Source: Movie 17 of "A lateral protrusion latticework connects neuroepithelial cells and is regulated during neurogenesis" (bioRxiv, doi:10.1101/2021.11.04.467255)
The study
The authors electroporate the neural tube of chick embryos (HH10-12) so that only scattered cells carry fluorescent markers. At HH17-18 they explant half of the spinal cord and film the apical ends (endfeet) of the neuroepithelial cells face-on from the lumen side, to characterise their protrusions and cytoskeleton.

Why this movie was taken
It is part of the description of the cytoskeleton of protrusions that extend sideways below the adherens junctions. No drug or mutant is used. Cells mis-express mNeonGreen-ENA (also called ENAH), a protein involved in actin filament elongation, and F-tractin-mKate2, which labels the actin cytoskeleton. Three stacked panels show the same field: green (top), magenta (middle), merge (bottom). The channels are not labelled; green is presumably ENA and magenta F-tractin. Each frame is a maximum intensity projection of a deconvolved stack (normally 10 planes, 0.5 µm apart). Images are 10 s apart; the clock runs from 00:00 to 10:00 (min:s). No scale bar is visible.

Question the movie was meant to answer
Where is ENA located in these cells relative to actin and to the protrusions, and does this change over time?

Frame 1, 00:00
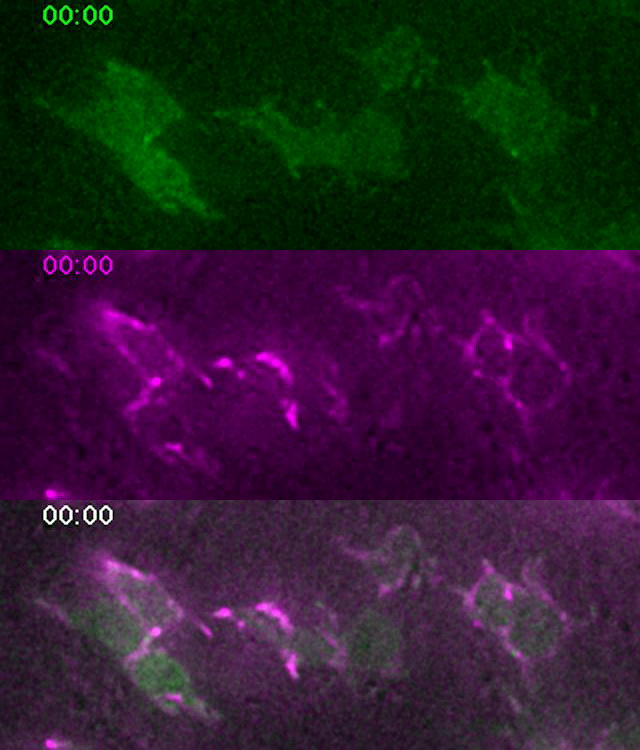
Neuroepithelial cells of the chick spinal cord span the wall of the neural tube, and here we look from the lumen onto their apical endfeet. Each endfoot is normally held to its neighbours by cadherin-based adherens junctions backed by a cable of actin (PMC5653239), and the protrusions under study extend sideways just below that ring. In other cells, Ena/VASP proteins sit at filament barbed ends, delay capping and bind profilin-actin, so they promote filament growth at filopodial tips and lamellipodial edges; they also gather at junctions and focal adhesions (PMC10340426). The movie asks which of these sites ENA uses here.

At the start, the scattered labelled cells already have polarised outlines and fine processes. F-tractin traces the cortex of the paired endfeet and is concentrated in short, intense stretches along cell edges and contacts, probably junctional actin cables or protrusion bases, which the projection cannot separate in depth. ENA is mostly diffuse through bodies and processes, with two clear exceptions. At the left cells' contact, an ENA accumulation about 2.4 times the neighbouring body level lies on the F-tractin line, just beside its most intense spot. In the notch on the middle cell's upper side, a thin process carries an ENA focus at its tip, about 1.9 times body level, where F-tractin is weak. Over-expression probably adds to the soluble pool. One frame cannot tell whether the processes are growing or retracting.

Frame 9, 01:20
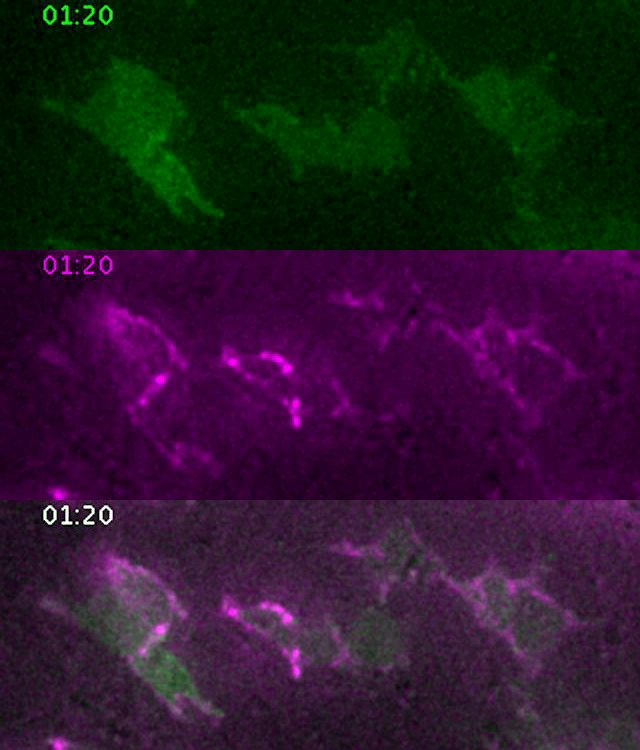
The endfeet keep remodelling their sideways processes within tens of seconds, while some of their strongest actin stretches hold in place. The right-hand pair sends a process toward the upper cell. It spans most of the gap by about 00:30, ENA-filled cytoplasm crosses the whole gap from 00:50, and F-tractin forms a distinct strand by 01:20, probably through filament assembly and bundling, although a projection cannot prove that the two cells touch. The lowest cell of the left group forks at its far end into two prongs. The middle cell's leftward process shortens slightly, and the thin process in its upper notch curls, shortens from about 01:00 and is withdrawn by 01:20.

F-tractin persists along the middle cell's curved edge, which fits stable cortical or junctional actin there. The short patch in the lowest left cell fades within 30 s, so not all of these concentrations are stable cables. At the left cells' contact, the intense spot and the line leading from it both hold, as expected of a steadier junctional site.

ENA enters the bridge and prongs but remains mostly diffuse there. Its accumulation at the left contact also holds, at roughly twice body level, so ENA and actin share this contact for over a minute. The notch process loses the tip focus within tens of seconds of the start, before it retracts.

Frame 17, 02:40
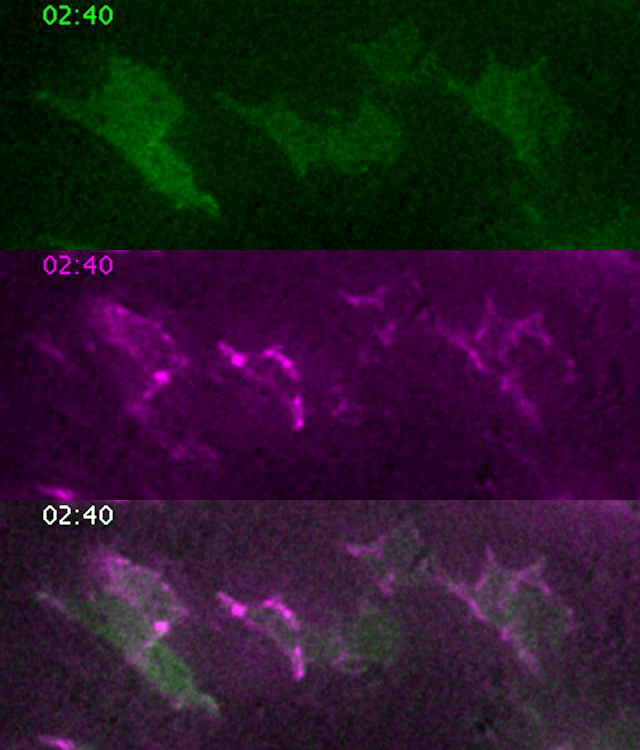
The endfeet keep turning over their sideways processes, extending some while withdrawing others. The right-hand pair lengthens one of its upper spikes into a slender F-tractin process, curved by 02:00, then straighter and still standing at 02:40, so it is not a momentary ruffle. Its bridge toward the upper cell thins briefly in F-tractin around 02:00 while actin strengthens along the adjoining cell edge, and ENA keeps filling it. The lowest left cell loses its fork, leaving one blunt end, and the middle cell's leftward process lengthens again into a thin point. The middle cell's upper notch stays almost bare until a small stub appears at 02:40.

At the left cells' contact, the intense F-tractin spot persists and the line leading from it weakens only slightly. The middle cell's curved actin edge also persists. Its lower patch lies inside a short, ENA-filled projection, so that actin probably belongs to a protrusion rather than to a continuation of the cortical edge.

The ENA accumulation at the left contact weakens from about 2.4 to 1.8 times body level between 02:00 and 02:30, while its actin spot stays intense. The dense actin there therefore does not depend on a constant local ENA excess. Elsewhere ENA fills the lengthening processes, with at most a faint hint at some tips; a small bound pool could be hidden beneath the soluble one.

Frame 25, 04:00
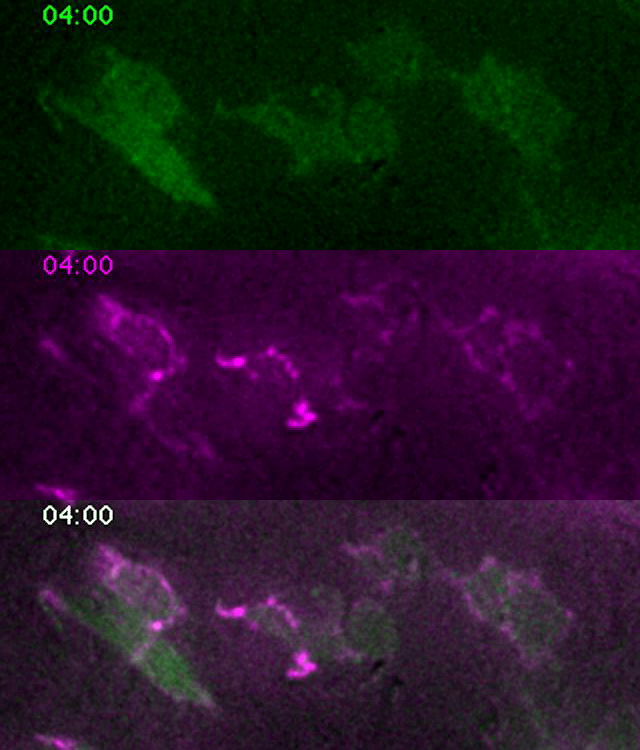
The middle cell rapidly builds protrusions on two sides, and ENA and actin mark them differently. From its upper notch a thin process grows out from about 03:00, is long by 03:50 and curls back on itself at 04:00. ENA fills it and forms a focus at its tip at 03:40 and 04:00, about 1.7–1.8 times body level, while F-tractin there is barely above background. This fits ENA acting at the ends of sparse, growing filaments, although the focus is lost at 03:50 and so is intermittent.

On the lower side, the F-tractin patch thickens and kinks at 03:10–03:30, spreads sideways into a hook by 03:50, and is a compact, branched cluster at 04:00; ENA-filled cytoplasm follows the hook, so it is a protrusion, with branching or bundle folding as possible causes. In the leftward process, the spot and its short extension merge into a continuous rod with an upturned tip, consistent with bundle reorganisation.

The right-hand pair instead withdraws its upper spikes, and its F-tractin edge becomes weaker and patchier, giving rounder outlines. The lowest left cell sharpens its blunt end, while the neighbouring process curls at its tip. The left contact keeps its actin spot.

ENA elsewhere stays diffuse and rises little at the remodelling lower cluster, so dense actin and the ENA tip focus lie in different protrusions.

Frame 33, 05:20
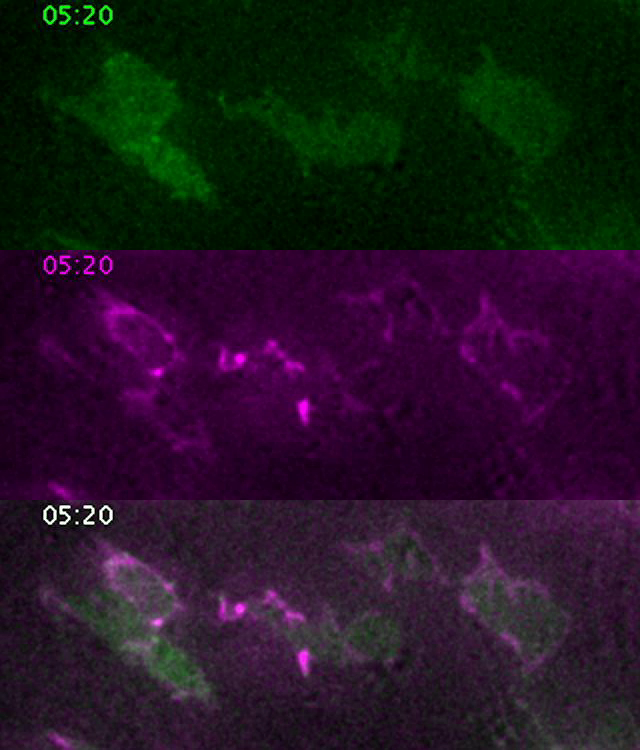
The endfeet rebuild protrusions within tens of seconds. In the middle cell, the lower actin cluster stays in place but changes shape: its sideways hook is drawn in by about 04:30, and the remainder narrows into a compact, tapered spike by 05:20, with a small point of ENA-filled cytoplasm jutting out beside it. Filament disassembly plus bundling or contraction could explain the collapse. The curled process in the upper notch shortens from 04:20 to little more than a stub by 05:20. In the leftward process the actin rod splays at its tip from about 04:40, leaving a stable spot at its base and an angled tip. The curved edge becomes a zigzag, so this cortical actin is not fixed either.

The right-hand pair raises a new upper spike by 04:40 that still stands at 05:20. Its bridge to the upper cell fades in F-tractin, although ENA-filled cytoplasm remains across much of the gap. The lowest left cell blunts its point, yet the left contact spot persists, consistent with a steadier junctional site.

ENA enters the new spike and remains mostly diffuse, but small foci come and go. One sits at the upper edge of the middle cell's body from 04:40 to 05:10, and another appears at the leftward process tip at 05:20, about 1.7 times body level. The basal actin spot in that process shows no matching ENA peak.

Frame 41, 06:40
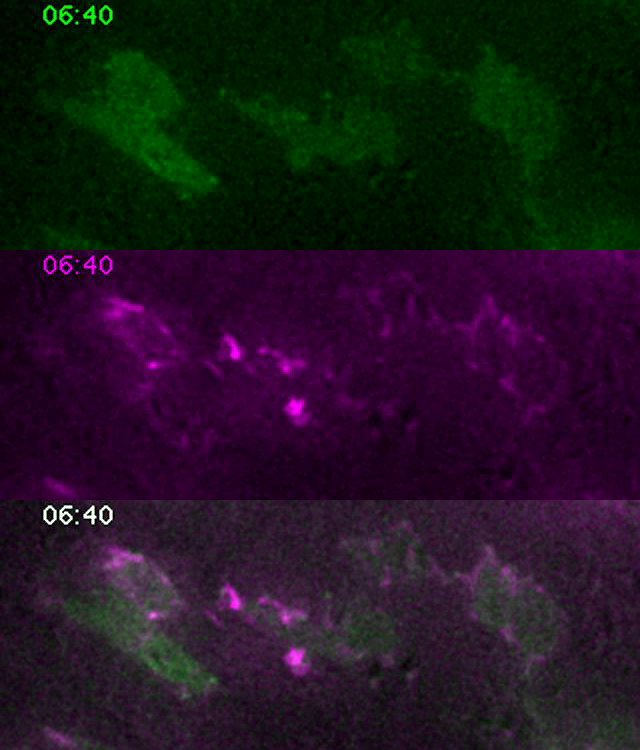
The middle cell keeps its actin-rich protrusions but continually reorients the bundles inside them. In its leftward process, the splayed tip gathers back toward the basal spot by 05:30. F-tractin then fans out at 06:00, forms a rod by 06:10, and swings upward about the spot before folding into a hook at 06:40. This suggests a bundle pivoting on a denser base, though regrowth in a new direction is possible. The lower spike kinks and rounds into a short-pronged cluster by 06:30, so its collapse was not a final retraction. In the upper notch, the stub grows again from 06:00, so this site launches a thin process repeatedly.

The right-hand pair's bridge reaches its weakest state at about 05:40–06:20, when F-tractin in the gap falls almost to background. ENA-filled cytoplasm spans the gap again by 06:40 while F-tractin is still weak, so the process recovers before it has a dense actin strand. The left contact spot persists, while an F-tractin line extending from it toward the lower cell comes and goes.

ENA forms a focus at the regrowing notch process's tip at 06:00–06:10, about 1.6 times body level, again with little F-tractin. Its accumulation at the leftward tip is lost as actin there reorganises but briefly returns by the hook at 06:40. Tip recruitment is therefore recurrent rather than sustained. Weaker cortical F-tractin may partly reflect bleaching.

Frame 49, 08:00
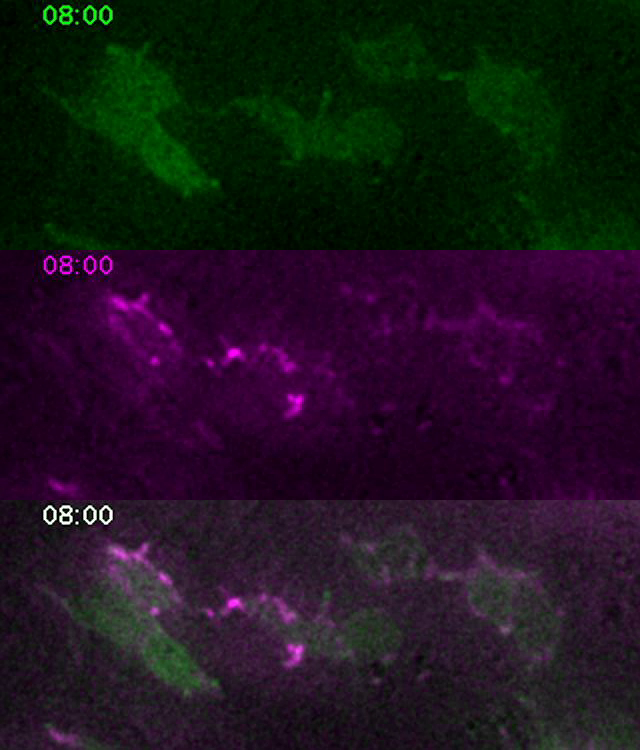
The endfeet extend a round of fine protrusions, and ENA again marks a thin one better than actin does. The middle cell's notch process carries an ENA tip focus at 06:50, stands as a slender spike from about 07:10, is curved at 07:50 and straighter by 08:00. ENA stands out along it and at its far end at 08:00, about 1.7 times body level, while F-tractin is barely detectable. ENA also brightens within the right-hand pair's bridge, where F-tractin has become a more continuous strand toward the upper cell from 07:50. This fits ENA supporting filament elongation in thin processes, though the tip focus is absent in most frames between 06:50 and 08:00.

The upper left cell grows short F-tractin prongs from its edge by 07:30, and its neighbour thins its outward process into a fine point away from the group. In the middle cell's leftward process, the hook collapses onto its basal spot by 07:10, sends out a brief spike at 07:20, then withdraws it. The lower cluster becomes forked, and ENA at its densest point is now modestly raised, about 1.4 times body level, whereas the equally dense basal spot shows no such rise. Dense actin alone thus does not predict ENA.

The left contact actin spot persists, but ENA there has sunk to about 1.5 times body level, no longer distinguishable from ordinary variation within the cells.

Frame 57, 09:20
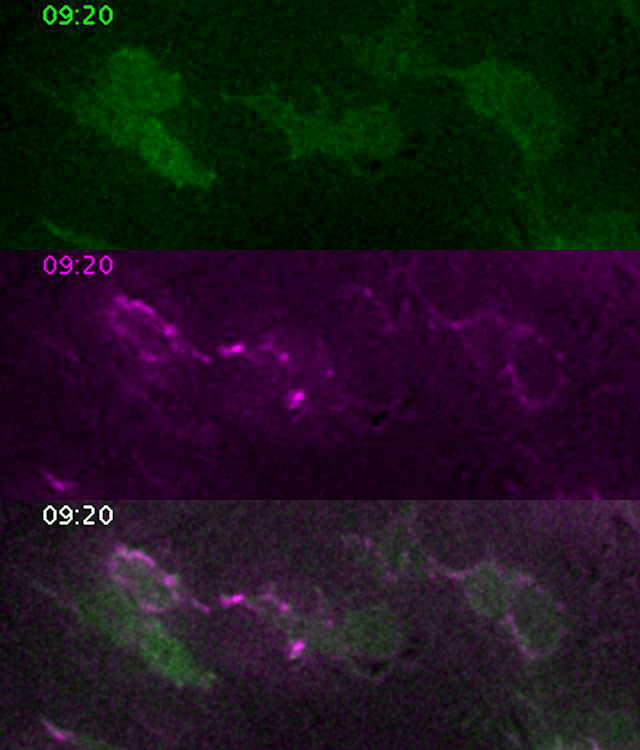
The endfeet now restore smoother cortical outlines, and the middle cell gradually loses its thin upper spike. The spike leans at 08:10–08:20, bends into a hook by 08:30–08:40 and leaves only a short remnant by 09:20. ENA forms a tip focus at 08:10 and 08:30, about 1.7 times body level, but not at 08:20 or after 08:30. ENA may act in short bouts at the tip, but the bending and loss suggest a weakly bundled or unanchored filament core, in line with its faint F-tractin.

The upper left cell withdraws its prongs, and F-tractin forms a nearly continuous rim. The left contact spot holds until about 09:00, then spreads into this border, so the site is longer-lived than most protrusions but not fixed. A thin F-tractin strand grows from a small spot beside the middle cell's process and reaches toward the upper left cell by 09:20, while basal actin in that process elongates into a rod; which cell made the strand is unclear. The lower forked cluster compacts again, with ENA still about 1.4 times body level at its densest point.

The right-hand pair keeps its ENA-filled bridge and gains F-tractin along the shared contact and lower rim, through cortical assembly or a depth shift. ENA shows no matching rise there.

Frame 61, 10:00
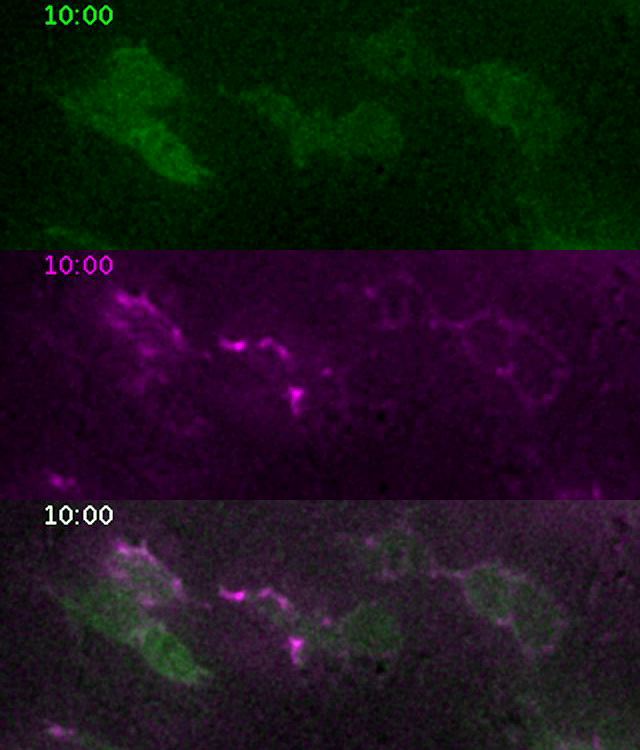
The endfeet keep remodelling actin to the end of the film without building a lasting ENA-rich tip. The middle cell's notch process is fully withdrawn by 09:50. The F-tractin strand between the upper left and middle cells breaks down by 09:40 to a faint spot, so no stable link formed; at 09:30 it was still joined to the upper left cell, perhaps its source. That cell's rim becomes streakier and regrows a short prong.

In the middle cell's leftward process, the actin rod swings its outer end upward by 09:40 and then levels, again consistent with a bundle pivoting on a denser base. The lower cluster stretches into a stemmed Y by 10:00 as ENA-filled cytoplasm juts out there, which fits renewed protrusion. The right-hand pair's contact F-tractin shrinks to a short bar and its rim weakens, but it keeps its bridge.

ENA remains mainly diffuse at the end. A modest excess persists at the lower actin cluster, about 1.35 times body level, but none at the basal spot of the leftward process, and the early accumulation at the left contact is gone. Across the movie ENA thus visits three kinds of site: a cell contact early on, the tip of a thin, actin-poor process intermittently, and one dense actin cluster weakly and late. Over-expression could still mask a small bound pool elsewhere.

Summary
Neuroepithelial endfeet continually rebuild sideways actin-based processes, while their cell bodies largely keep their relative places. From 00:00, F-tractin marks cortical edges, contacts and dense patches, and ENA fills bodies and processes. The right-hand pair forms a bridge toward the upper cell by 01:20; its F-tractin fades almost to background around 05:40–06:20, ENA-filled cytoplasm spans the gap again by 06:40, a continuous F-tractin strand returns by about 07:50, and the bridge remains at 10:00. The pair's upper spikes come and go within minutes. In the middle cell, a lower actin cluster persists throughout but spreads into a hook (03:50), condenses into a spike (05:20), forks (08:00) and becomes a stemmed Y (10:00). Its leftward actin bundle splays, folds and swings about a denser base. From its upper notch, a thin ENA-filled process extends three times: it is out at 00:00 and gone by 01:20, long and curled at 04:00 and a stub by 05:20, then out again from 06:00 until it is withdrawn by 09:50. The left contact's actin spot lasts until about 09:00, consistent with a steadier junctional site. Probably, local filament assembly, bundling and disassembly renew protrusions on longer-lived cortical and junctional actin.

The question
The movie answers this partly. ENA is mainly diffuse in the cell bodies and enters every kind of protrusion, but it is also locally enriched, and this changes over time. At the left cells' contact it starts at about 2.4 times body level, falls to about 1.8 by 02:30 and is indistinguishable from ordinary variation after about 07:30, although the actin spot beside it stays; bleaching is too small to explain this, since the body signal falls only about 10%. At the tip of the middle cell's notch process it forms intermittent foci of about 1.6–1.9 times body level (00:00, 03:40, 04:00, 06:00, 06:50, 08:00, 08:30), with little F-tractin. At the middle cell's lower actin cluster it rises modestly, to about 1.4 times, from about 06:50. The equally dense basal spot in the leftward process shows no enrichment, so ENA does not simply follow actin density. In the study's companion ENA film at the junctions, the same reporter gathers in points several times above the cell bodies, so it can report binding; here binding is weaker or more transient, probably because this view lies mostly below the junctions. The projection prevents placing each signal in depth, and over-expression could hide a small bound pool.

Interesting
1. The middle cell launches a thin process from the same notch three times, with recurring ENA tip foci but little F-tractin. It could have a sparse, poorly bundled core elongated in short bouts, or a folded tip could simply hold more cytoplasm. I am confident of the recurrence and moderately of the foci. A volume marker, endogenously tagged ENA and a fascin marker would help, as would relating tip focus to extension speed at higher frame rate.

2. ENA leaves the left contact over minutes while its actin spot persists. The contact may mature and need less filament elongation, or may shift in depth. My confidence in the decline is good; the cause is a guess. Cadherin and vinculin markers with unprojected stacks would test this.

3. The middle cell's leftward bundle changes angle around a dense base (05:20–06:40, 09:20–10:00), and the right-hand bridge recovers along much the same path. Myosin pulling on an anchored bundle, or regrowth from a marked launch site, could do this. My confidence in reorientation is moderate. Faster volumetric imaging, photobleached marks and myosin inhibition would separate these; differently coloured neighbours would show whether the bridge touches the upper cell.

